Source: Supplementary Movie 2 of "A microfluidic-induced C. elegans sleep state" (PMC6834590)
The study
The authors confine adult C. elegans in microfluidic chambers of different sizes, film them for hours, measure how much they move, and test how the environment and particular neurons affect their behaviour.

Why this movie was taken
It is part of the basic description of behaviour in the small chamber, about 50 µm wide and 1100 µm long, which partially immobilises the animal. One day-1 adult is shown, probably wild type (N2); the movie's strain is not stated. Standard assays used M9 buffer without food, at 21–22 °C, imaged at 3 frames per second. There is no fluorescent marker: the bottom panel is the video with background subtracted, the worm grey, with white lines outlining the chamber. The top panel is activity (arbitrary units), calculated by subtracting consecutive frames; traces were usually smoothed over 20 s and normalised. A vertical white line sweeps along it to mark the current time. The red dashed line is unlabelled, probably the authors' activity threshold (0.06 for this chamber). Time bar on the trace 20 s; no clock and no length bar.

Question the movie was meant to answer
How does the movement of a partially immobilised worm vary over time, and how does the activity trace relate to what is seen in the video?

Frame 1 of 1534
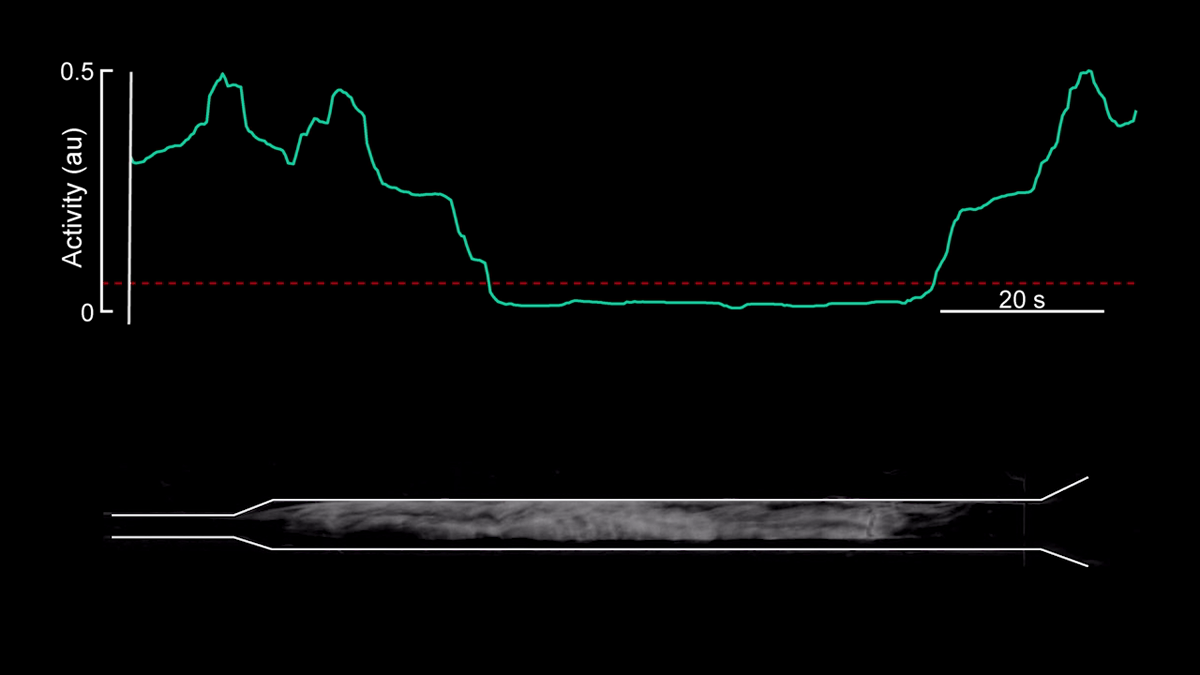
The system is one adult C. elegans whose locomotor circuit is working against the walls of a chamber hardly wider than its body. In freely moving worms, command interneurons choose forward or backward movement, and cholinergic motor neurons contract body-wall muscle on one side while GABAergic neurons relax the other, so bends travel along the body; stretch feedback helps pass them on. Here the body nearly fills the channel, from the narrowing at one end almost to the flared end, so full bends cannot form and muscle effort should appear as small bends and short slides. Touch neurons and proprioceptors probably sense the confinement, and there is usually no food. The experiment asks whether motor drive stays steady or switches between states; in other work, sleep-active neurons such as RIS and ALA can silence movement as a whole.

The worm is now in an active state: activity is about 0.3, roughly five times the probable threshold, though a single still cannot show the motion itself. The full trace already shows that activity will fall in steps to near zero by about 45 s, stay below the threshold for almost a minute, then recover. That could be reversible quiescence, and the video must show whether the whole body stops. Smoothing may blur when each transition happens, and head and tail are not yet clear.

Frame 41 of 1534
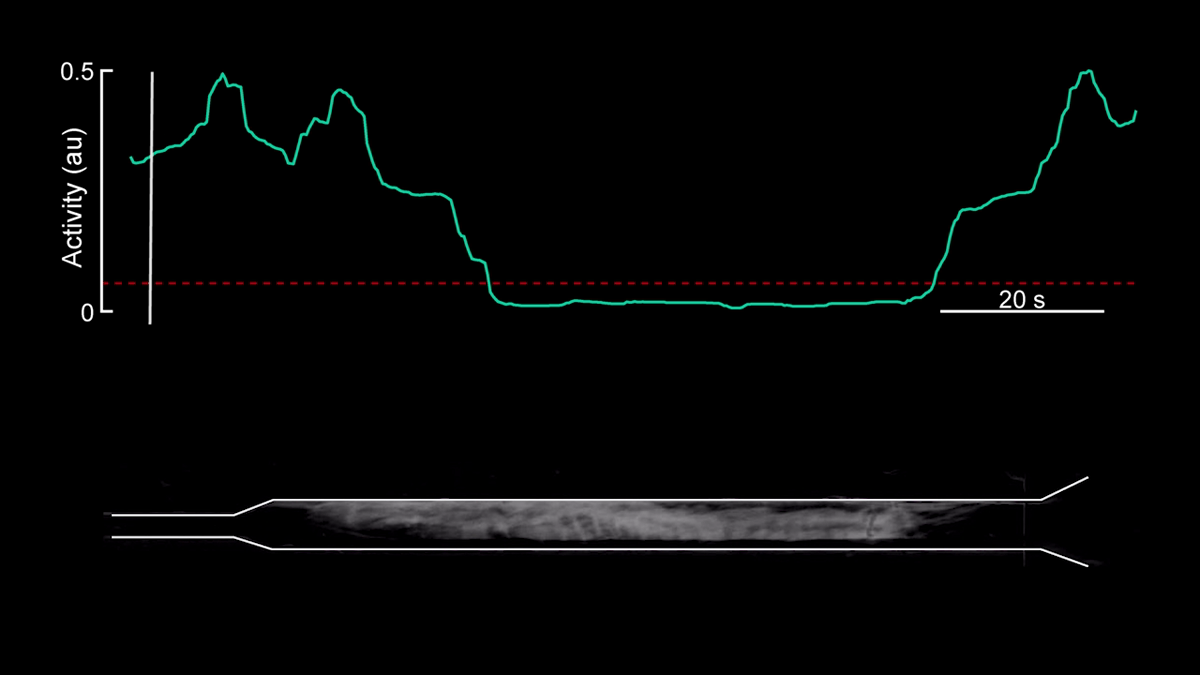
The motor circuit is driving the body rather than merely holding tension, which confirms the active state inferred from the first still. Over about 3 s of trace time, the worm first pushes a fine, whip-like tip deeper into the narrowing, then withdraws it into the main chamber. That tip is almost certainly the tail, which makes the slender end near the flare the head. The whole trunk shifts headward, by up to 2–3% of body length near the tail and less than 1% at mid-body, so this is a short forward slide combined with shortening of the rear of the body, not just a twitch of one tip.

With the walls blocking full bends, alternating muscle contraction probably pushes against them and gives only this small displacement. In freely moving worms, forward crawling depends on the AVB-supported circuit; whether that circuit drives this slide is a guess. Activity rises only slightly, from about 0.31 to 0.33, as expected if smoothing over many seconds hides single strokes.

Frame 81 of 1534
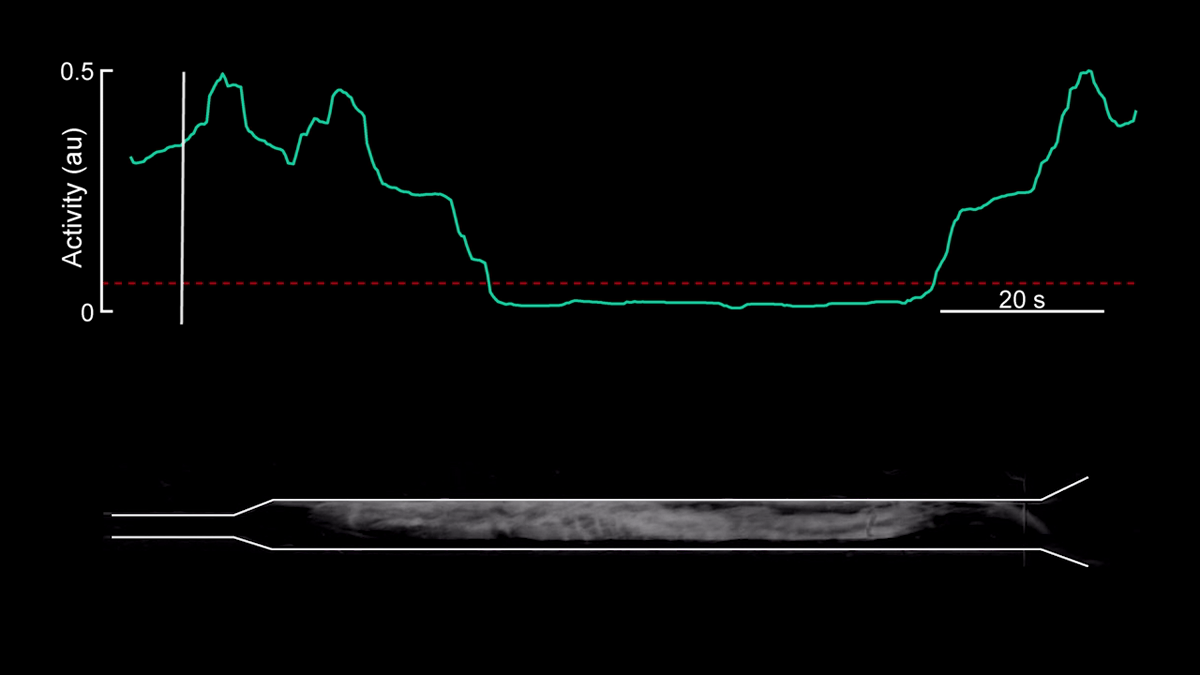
The motor circuit is still active, but its output over these roughly 3 s of trace time is concentrated at the head end. The tail stays where it had withdrawn to, and the forward slide has almost ended. The slender head end lies along one wall at first, reaches to the flare, then in the last second or so draws back and finishes curved toward the other side. The trunk next to it rearranges strongly, while movement falls off toward the tail.

Muscles along the whole body may be contracting, but only where the walls open can one-sided contraction produce an obvious bend. A head-specific program is the alternative: in freely moving worms the head makes its own exploratory bends. The paler, narrower front beside the dense trunk would fit the pharynx region ahead of the intestine, which supports reading this end as the head. Activity creeps from about 0.33 to 0.35, so a moderate smoothed value can come from movement concentrated in one region as well as from whole-body travel.

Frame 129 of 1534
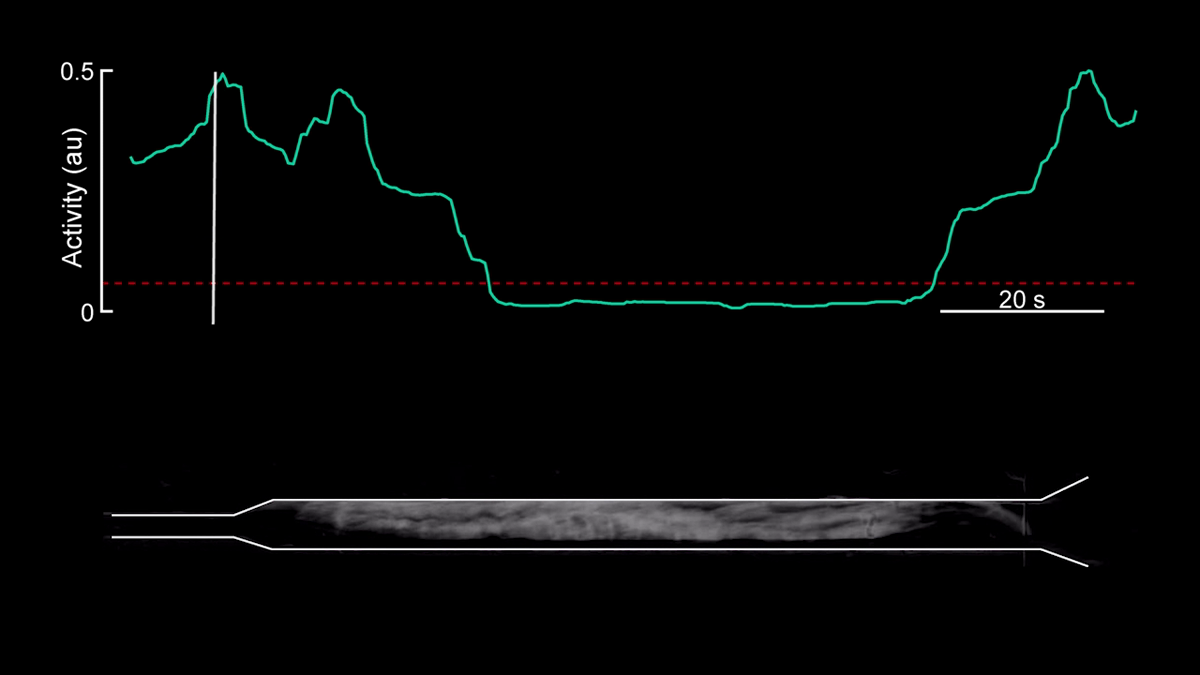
The motor circuit is now alternating bends at the head and, over about 4 s of trace time, changes the direction of net thrust. The head straightens along one wall and reaches into the flare, then curves back across the channel. In the last second or so it also withdraws into the chamber while the whole trunk shifts tailward by about 1% of body length, against the first slide.

This is a small backward movement after a small forward one. In freely moving worms such switches reflect a shift from the AVB-supported forward circuit to the AVA-dominated backward circuit; here that is only a guess, since elastic recoil against the walls could also shift the body.

Activity climbs from about 0.35 to 0.47, with a steep final step. Mid-body texture also rearranges, so more than the head is contributing, but because of smoothing the step may include strokes outside this interval.

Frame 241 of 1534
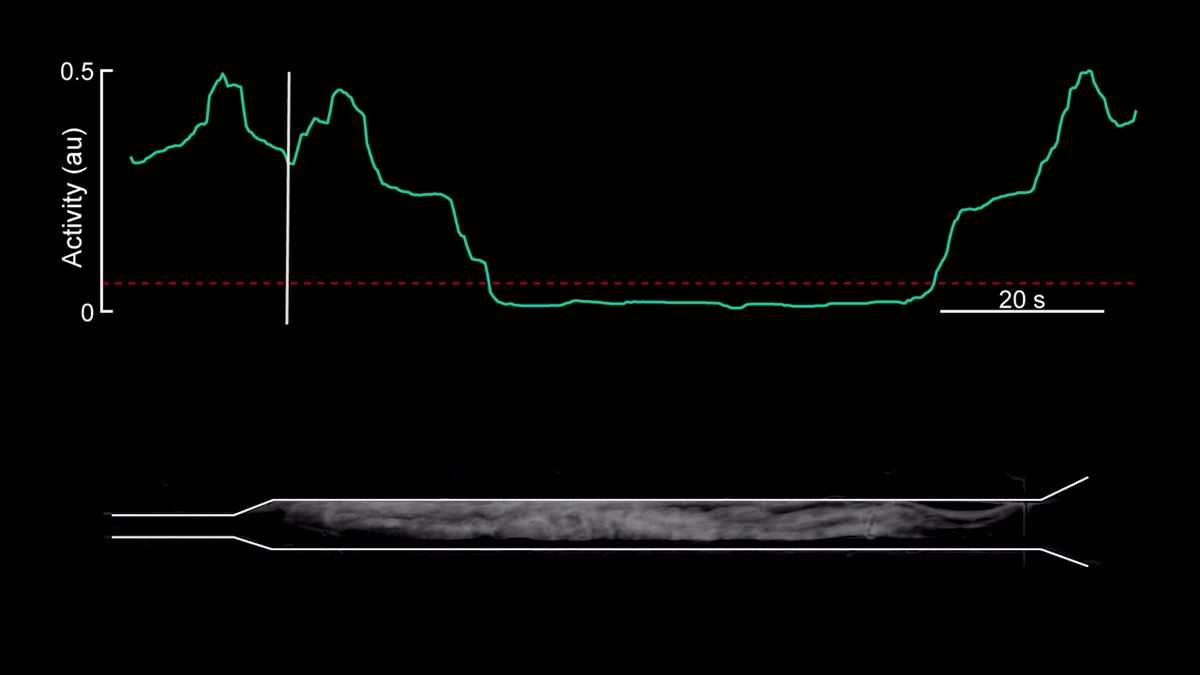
The motor circuit keeps producing bends but with little net travel over about 9 s of trace time, so the worm looks like it is straining in place rather than entering quiescence. The body first slides slightly toward the narrowing, continuing the earlier backslide, and then that end largely holds its position. The slender end keeps its old curve while it shortens and re-extends, then flips to the opposite curvature in the second half, with its tip finally bent back toward the first wall. This reversal of curvature suggests that excitation has passed from one muscle side to the other. Elastic recoil alone would more likely leave the end straight.

Activity peaks near 0.49, drops steeply, then declines to about 0.31, still some five times the probable threshold. The visible flip comes after the steep drop, so the smoothed trace does not follow single strokes. The dip probably reflects fewer or smaller whole-body shifts, not a shutdown of motor drive.

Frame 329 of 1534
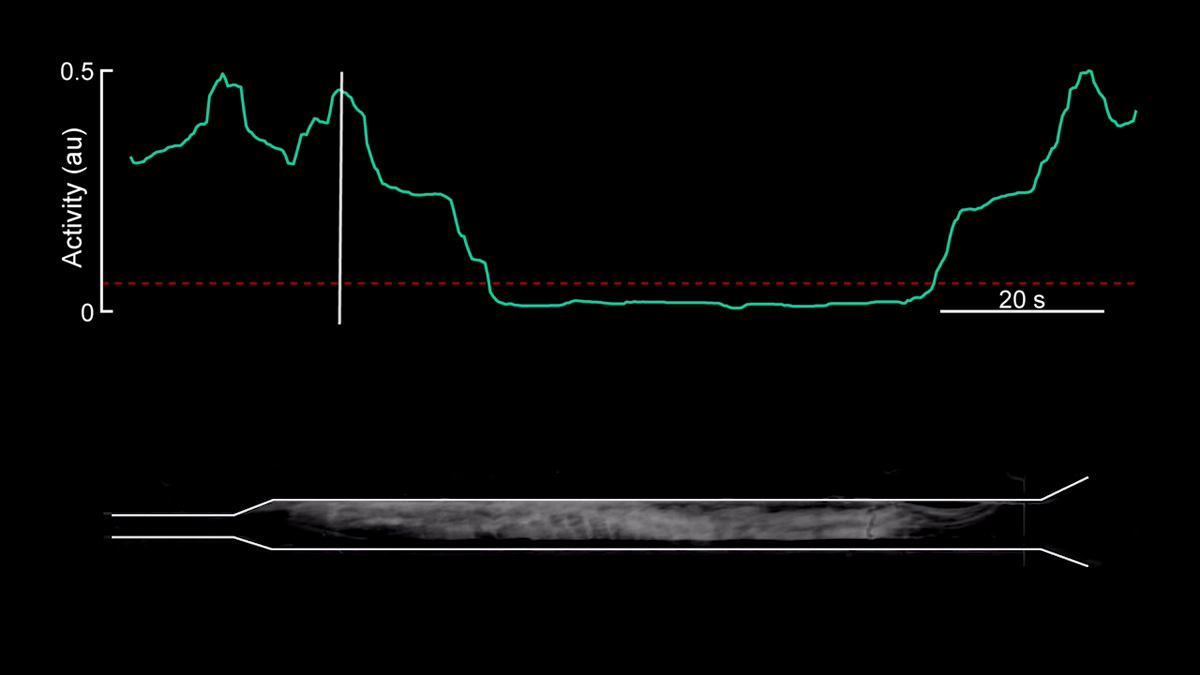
The worm's motor circuit stays engaged but gives little net thrust, so the animal is still straining in place, with no sign yet of quiescence. Over about 7 s of trace time, the tail barely moves and the trunk's net position stays within about 1% of body length. The head draws back in small strokes, pressed closer to the wall its tip was already bent toward. It keeps the same curvature, so muscle on one side probably holds the bend, or the wall does so passively; there is no second clear flip. The clearest change is in the trunk, whose inner texture rearranges much more from frame to frame than just before, especially in the first few seconds. Trunk muscles are therefore probably contracting hard against the walls.

Activity climbs from about 0.31 to 0.45. The trunk's renewed movement matches that rise, although the head gives little hint of it. The outline of a confined worm can stay almost still while its body works, so in this chamber internal movement is a better sign of motor effort than displacement.

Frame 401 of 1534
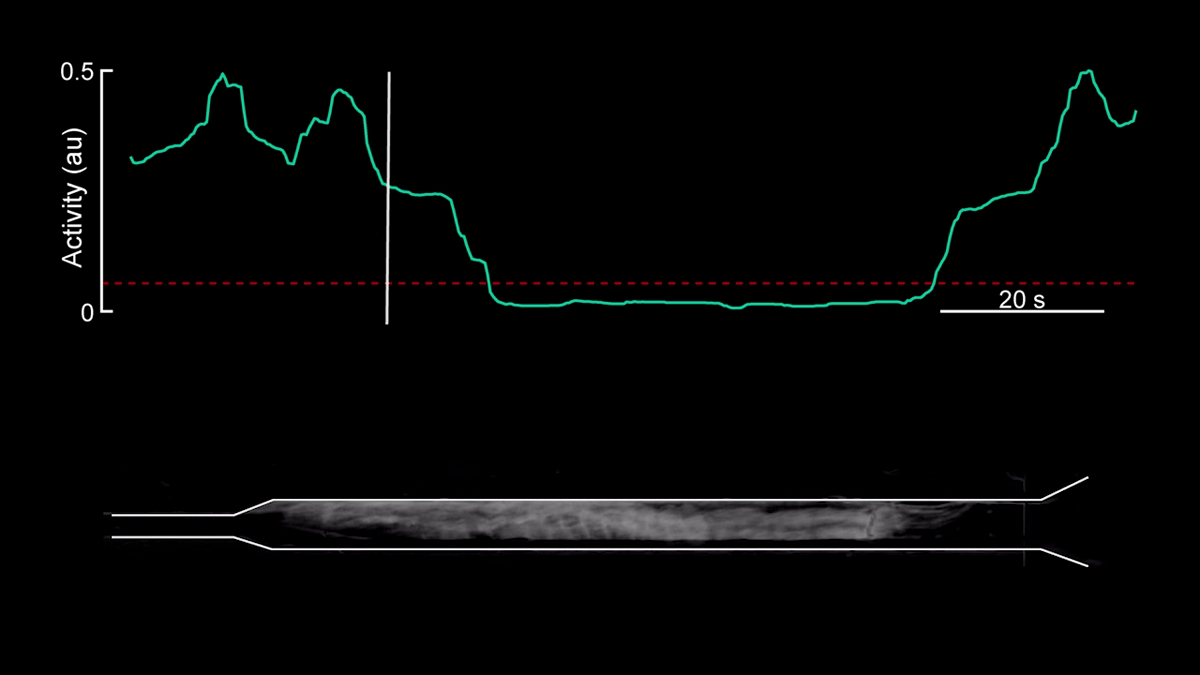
The worm's motor output is shifting away from the head but is not weakening along the trunk, so the animal is still active. Over about 6 s of trace time, the outline of the trunk and tail hardly moves, yet the mid-body contents and bands swing back and forth repeatedly, about as strongly as in the previous interval. The head makes only small strokes along the same wall and finishes withdrawn, without flipping its curvature. Trunk muscles are probably still alternating against the walls while one-sided contraction, or the wall itself, holds the head bent.

Activity nevertheless falls from about 0.45 to 0.26, steeply at first and then more gently, to roughly four times the probable threshold. Part of this may reflect the quieter head, but the trunk's movement does not fall to match. A smoothed trace may also blend in neighbouring moments, so its steep drop is poor evidence for a loss of motor drive here. Whether sleep-promoting neurons are already acting cannot be told from these frames.

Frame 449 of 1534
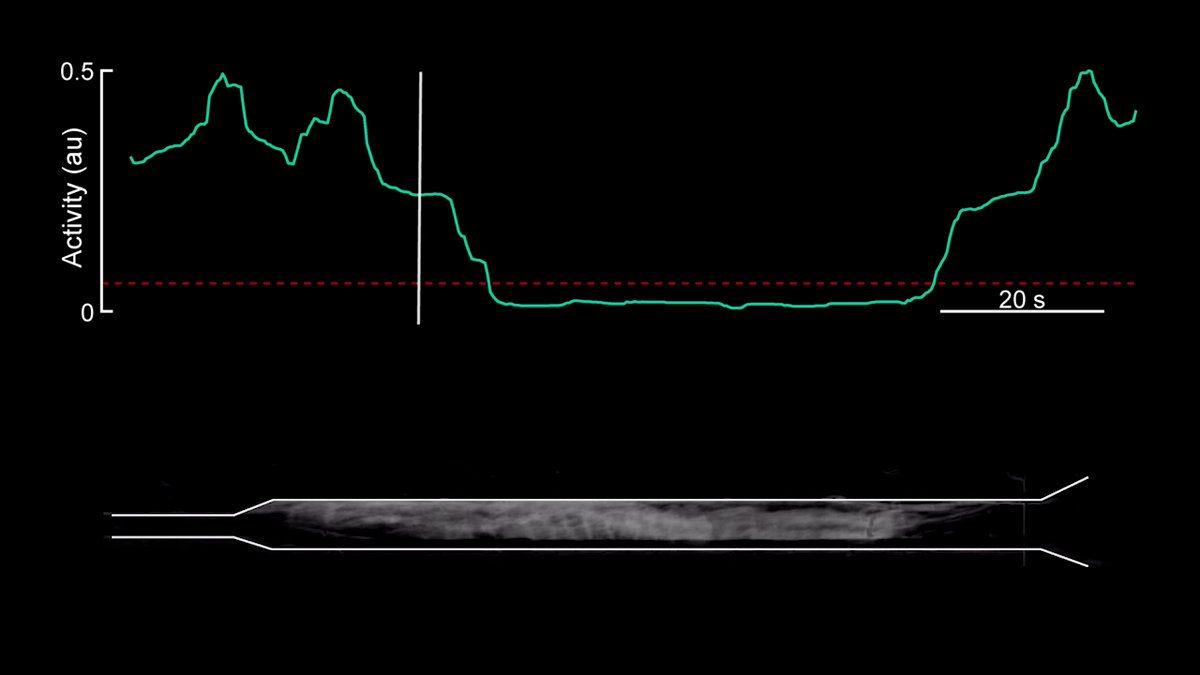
The worm's motor circuit is still working the trunk, even though the body goes nowhere and the head is almost parked. Over about 4 s of trace time, the mid-body texture makes several strong rearrangements, as large as those before, while the tail keeps its place. The head stays against the same wall at first, then in the last second or so straightens and reaches slightly further toward the flare. There is no flip of curvature, so this could be a small active stroke or the release of a one-sided contraction.

Activity barely changes, from about 0.26 to 0.24, still some four times the probable threshold. A moderate, level value fits a trunk that is moving while the head contributes little. The worm is therefore awake and straining in place, not yet close to still, and looking only at the freer end would have suggested a stop that the trunk contradicts.

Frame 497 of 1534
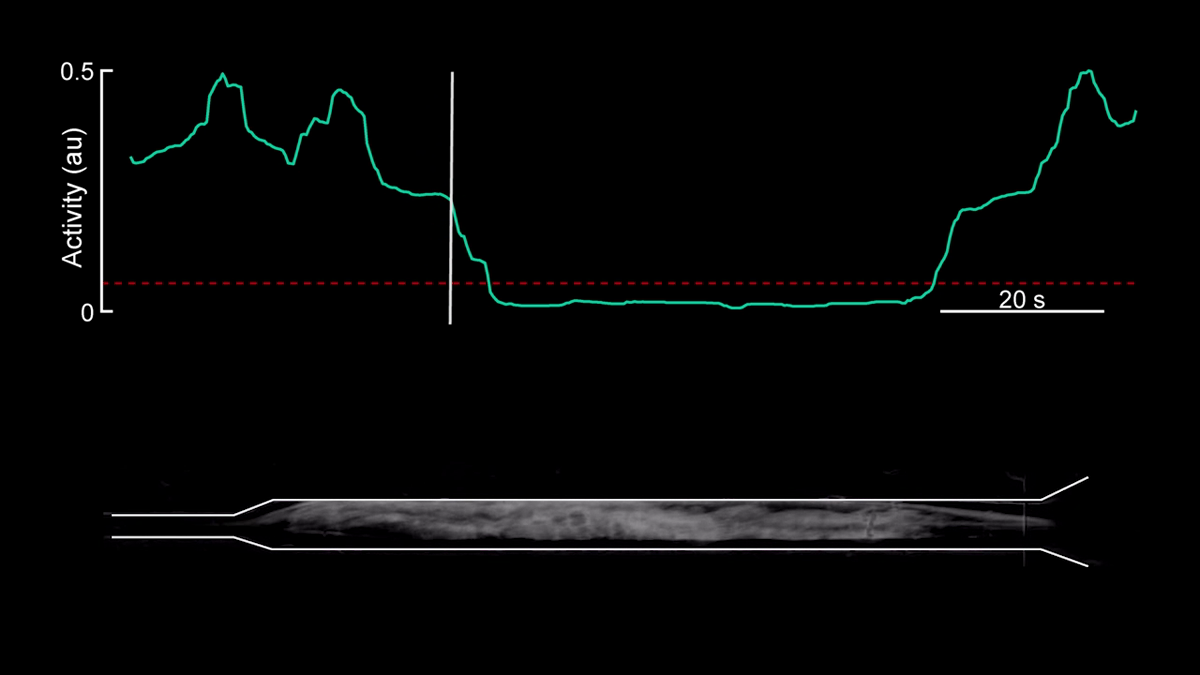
The motor circuit falls quiet along the trunk while the head and tail keep moving, so the worm is slowing by parts rather than stopping all at once. In the first second or so of about 4 s of trace time, the head swings off the wall into the flare with a curved tip and the trunk rearranges one more time. The trunk's frame-to-frame movement then drops to well under half of its earlier level. The head goes on to straighten, curve and straighten again in smaller strokes, and toward the end the tail bends toward the narrowing, although the trunk itself does not slide.

The head's strokes leave it nearly straight along the channel, so the one-sided contraction that had held it bent has probably been released. In freely moving adults in microfluidic arenas, sleep bouts begin with 10–20 s of gradual slowing and brief pauses (PMC7939084), and this decline looks similar. Sleep-active neurons could be silencing the trunk first, but an ordinary lull in drive would look the same. Activity slips from about 0.24 as the trunk quietens.

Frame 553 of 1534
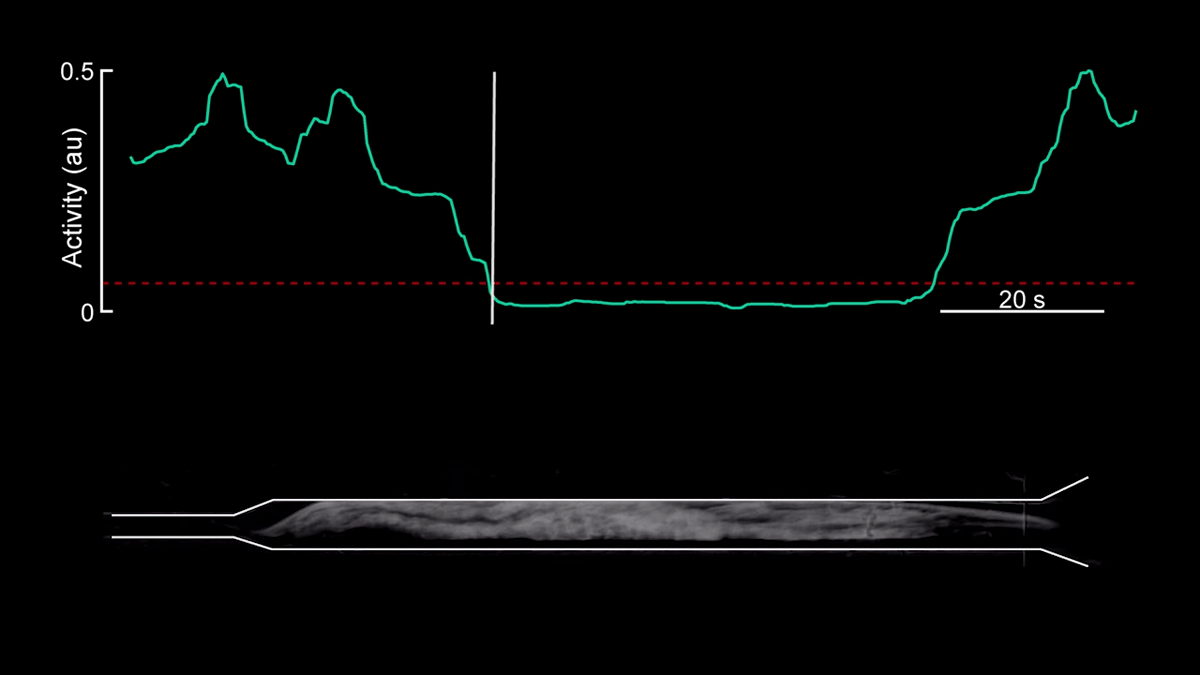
The worm winds down to a whole-body stop, so this is probably the onset of the long quiescent bout. Over about 4.5 s of trace time, the trunk makes one last weak rearrangement at around 1–2 s. The head curves gently and makes small shifts until about 3 s, and the tail, pointing into the narrowing, bends toward one wall and makes its last movement only at the end of the interval. None of these movements displaces the trunk.

Because the freer head quietens along with the trunk and tail, a global loss of motor drive is more likely than blocked movement. Sleep-active neurons such as RIS could impose it, but the video cannot identify them. The gentle bend may be held by low muscle tone or simply by the walls.

Activity falls in steps to about 0.03, crossing the probable threshold about 1 s before the tail's last shift. The trace thus reports the fall in overall movement while small movements at the ends still continue.

